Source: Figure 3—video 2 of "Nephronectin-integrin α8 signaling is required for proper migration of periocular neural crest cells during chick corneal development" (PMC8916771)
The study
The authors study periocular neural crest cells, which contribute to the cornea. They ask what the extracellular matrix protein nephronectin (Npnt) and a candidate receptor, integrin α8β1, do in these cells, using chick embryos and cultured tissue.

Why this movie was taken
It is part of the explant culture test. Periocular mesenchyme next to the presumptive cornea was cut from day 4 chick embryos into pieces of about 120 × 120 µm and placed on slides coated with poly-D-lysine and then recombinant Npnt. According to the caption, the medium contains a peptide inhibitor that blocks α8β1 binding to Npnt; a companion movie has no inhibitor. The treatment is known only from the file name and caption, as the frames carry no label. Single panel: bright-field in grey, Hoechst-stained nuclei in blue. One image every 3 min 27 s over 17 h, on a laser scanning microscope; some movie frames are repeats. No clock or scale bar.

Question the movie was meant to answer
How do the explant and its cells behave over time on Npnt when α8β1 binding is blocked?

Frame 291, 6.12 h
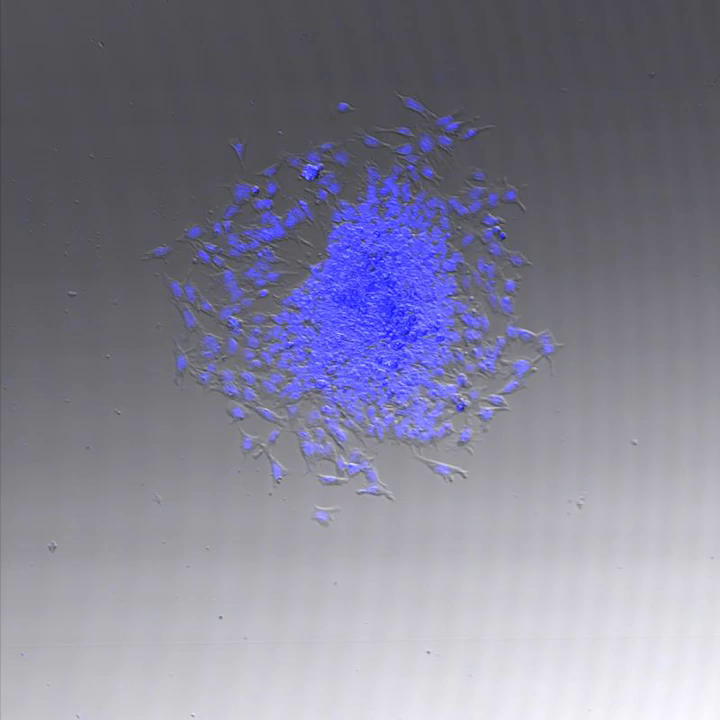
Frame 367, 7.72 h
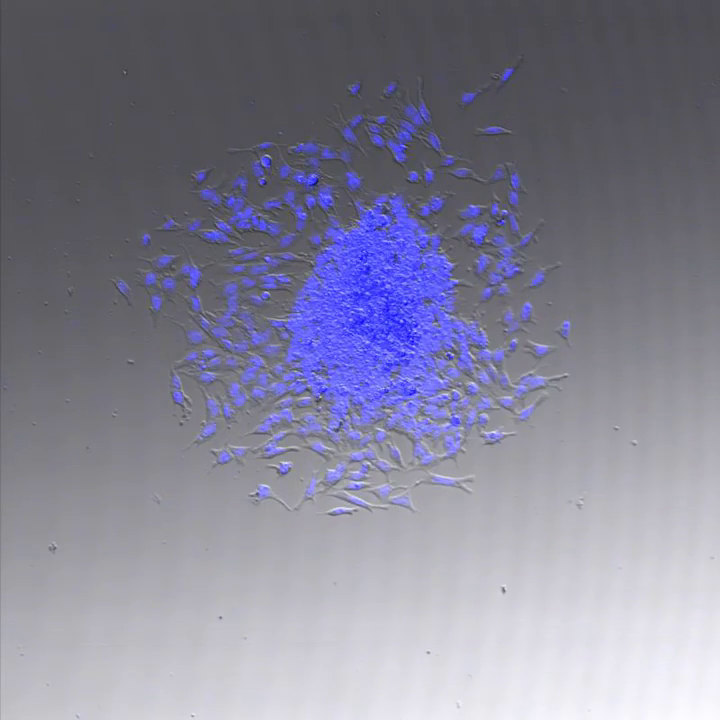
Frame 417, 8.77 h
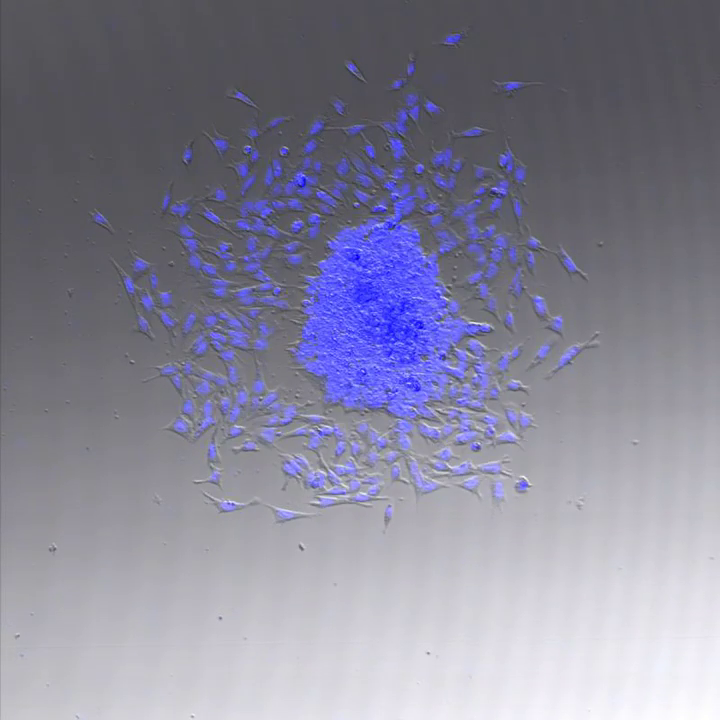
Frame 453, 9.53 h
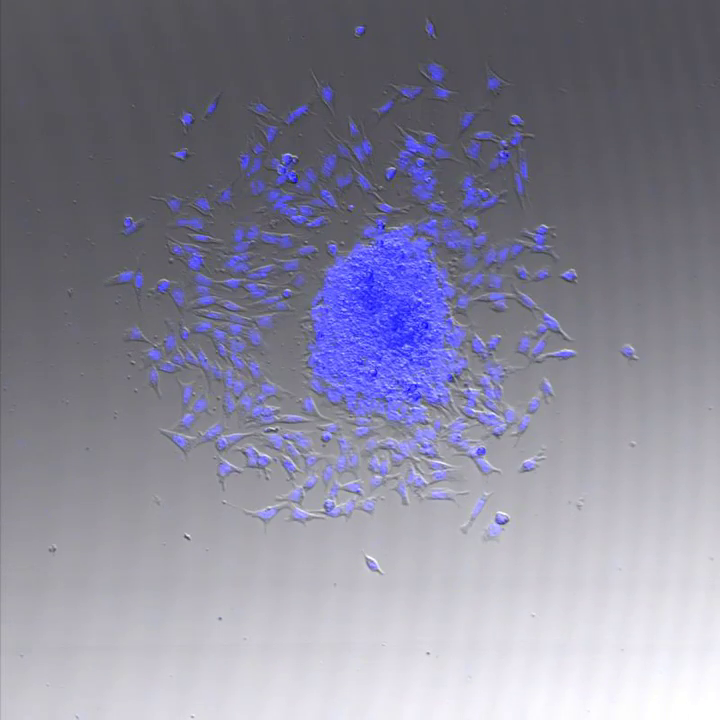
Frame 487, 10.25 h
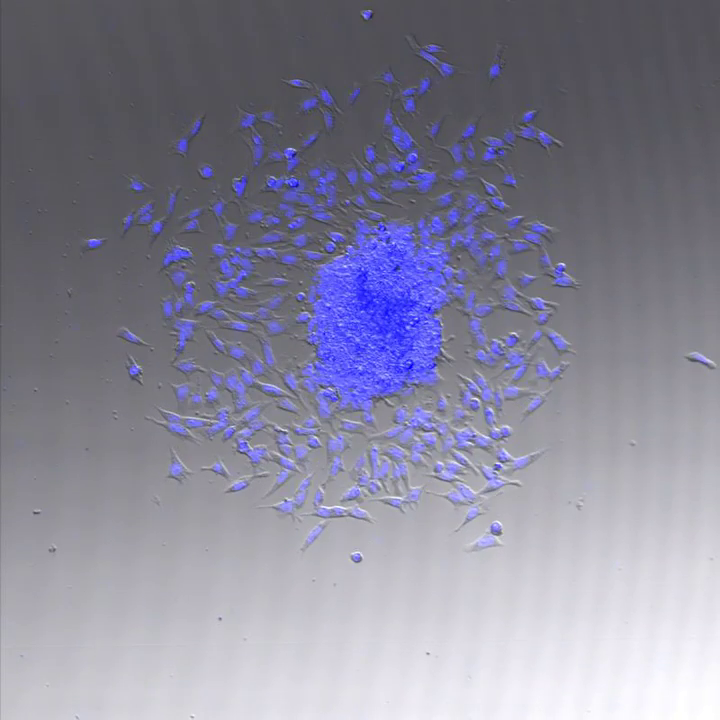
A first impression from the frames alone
The core spreads, then dewets in jumps while emigrants keep migrating. Seen: the mound spreads for about 6 h, then its flanks recoil in turn. The upper left goes at about 6.1 h, other sides at 7-11 h and the upper tether at 13.8-14.1 h. A smooth, nearly free mass is left while single cells around it still crawl. Known: spreading tissues can switch to retraction when contractility and cohesion exceed adhesion (active wetting/dewetting). Inference: partial loss of α8β1 grip may push the multilayered core past this threshold while single cells keep enough traction to move. The block could then act on tissue wetting more than on cell motility. By the notes, the companion core stays broad and joined to its outgrowth, but it started larger and there is only one explant of each kind.

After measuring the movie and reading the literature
Blocked explant spreads, then pulls back unevenly
In one explant with an adhesion receptor blocked, the clump of eye tissue spread for about five hours and then drew back into a compact ball, mostly by slow creep with about nine sudden one-sided snaps, while cells that had already left went on crawling.

What could not be tested comes first. There is one explant with inhibitor and one without, of different sizes, and no scrambled peptide, force measurement, cadherin block or inhibitor-plus-ROCK-inhibitor test. The cause is therefore inferred.

The event itself is real. In the blocked explant the dense core spreads from 11,262 to 28,372 px by 4.7 h, then contracts to 9,250 px at 14.6 h and rounds up, leaving a bare ring. Retraction is partly abrupt: 12 of 270 intervals, or 9 of 270 by a conservative count, have fast inward rim motion, in 10 one-sided episodes. Five are clear to the eye, at 5.9, 8.1, 8.7, 10.1-10.3 and 13.9 h; others are small and the last, at 16.1 h, is doubtful. Fast motion makes up only 19% of the inward movement, so 'in jumps' is too strong: it is creep with jumps. Stage drift and repeats do not explain it.

The companion shows 1 of 271 such intervals, at its dim opening frames. Its core also shrinks, to 65% of its maximum, but smoothly and within a dense outgrowth. Late shrinkage is thus not special to the block; fast recoil, isolation and rounding are what differ in this pair.

Emigrants keep crawling at 17-24 px/h, but they stop gaining net distance after about 12 h and late on are somewhat slower than companion cells, about 17-19 against 22 px/h (clock-corrected). 'Motility unaffected' is only approximate. Outgrowth counts plateau near 280 while the companion reaches 540. But the companion was larger and ahead from the start, and 118 nuclei are added here during the collapse. That the collapse limits supply is only a lead.

The paper's stills help. Two of two inhibitor examples have compact cores and two of two without have diffuse ones, and the ROCK inhibitor alone nearly flattens the core. These fit an adhesion-contractility imbalance, which I put at about 60%. Explant size is the main rival. The peptide contains RGD, so specificity to alpha8beta1 is open. The passages read report reduced migratory density only.

The nearest paper that I could open, PMC11285874, states the general rule: weak cell-matrix tension lets aggregates dewet. The two most relevant papers were not available. What is left as new is the time course in this tissue, in one explant: a new case of a known kind. The decisive test is size-matched explants with inhibitor, scrambled peptide, and inhibitor plus ROCK inhibitor, scoring core area, recoils, release rate and cell speed.

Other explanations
1. Size or composition (about 25%). For: companion starts larger (19,971 vs 11,097 px by coverage mask; 29,120 vs 15,619 px at 1 h); n = 1 each. Against: relative to 1 h, the companion ends at about 1.24 times its area and this core at 0.63; stills show the same contrast.
2. Thinning of the core by cell departure, as the main cause (about 5%). For: companion core shrinks smoothly too; outgrowth counts rise from 149 to 267 between 6 and 12 h here while the core shrinks, so departure contributes. Against: inward movement of rim texture and whole flanks, and a bare gap.
3. Light or Hoechst damage (5-10%). For: rounded cells appear late in both movies. Against: companion imaged the same way does not collapse; separately photographed stills show compact cores. Whether those explants had the dye and light is inferred from Methods, not stated per panel.
4. Stage jump, focus or splice (under 2%). Against: fixed speck static, one-sided recoil.
5. General RGD effect instead of alpha8beta1: compatible with the mechanical reading, cannot be separated.

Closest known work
Nearest paper opened: PMC11285874 (passages). It states that weak cell-matrix tension lets aggregates de-wet, with stress through E-cadherin contacts as the origin, and shows protrusion, retraction, detachment and inward flow. Same: rim detaches and moves back into a mound. Differs: micropattern confinement and cyclic retraction, no integrin block, not neural crest. Left as new: the time course and side-by-side recoil episodes in one chick periocular crest explant on nephronectin with the alpha8beta1 peptide.
Not available or not opened: Perez-Gonzalez 2019 Active wetting (PMC6753015) and Beaune 2018 (PMC6304987), both outside the open collection; Douezan and Brochard-Wyart 2012, Dewetting of cellular monolayers (citation in a check only). These are likely closer in physics than anything I could read.
PMC12442610 (word search; abstract): integrins and focal adhesions in carcinoma spheroid wetting, opposite direction. PMC11908352 (word search, no match).
Abstracts only: PMC10165398 (partial adhesion loss triggers actomyosin-dependent rounding of single cells), PMC3359283 and PMC2912296 (alpha5beta1-fibronectin and aggregate mechanics), PMC4786774 (cadherin-11 in crest adhesion).

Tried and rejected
My first comparison stretched the companion to 17 h; its burnt-in clock runs 02:00 to 17:28, a 15.4 h span. After correction my earlier statement that outgrowth counts were level until 5 h is withdrawn: by elapsed time the companion leads throughout (52 vs 39 at 1 h, 181 vs 142 at 5 h, 370 vs 232 at 9 h, 540 vs 279 at 15 h). If its clock is used as culture time (+2 h), it trails or matches until 6 h, so the comparison depends on an unknown start. Checks carry the uncorrected companion times; its speeds there must be multiplied by about 1.10 (18-26 becomes about 19-28 px/h).
My earlier figure of 1.7-2.3 for the companion's final over starting area is also withdrawn; its first frame is dim, and 1 h is a better base (about 1.24).
Masks from checks merge core and outgrowth in the companion; drift could not be measured on its background; a check returned nothing. Tracks were not checked by hand, and nearest-neighbour swaps could affect speeds. Summed blue was rejected because of saturation.

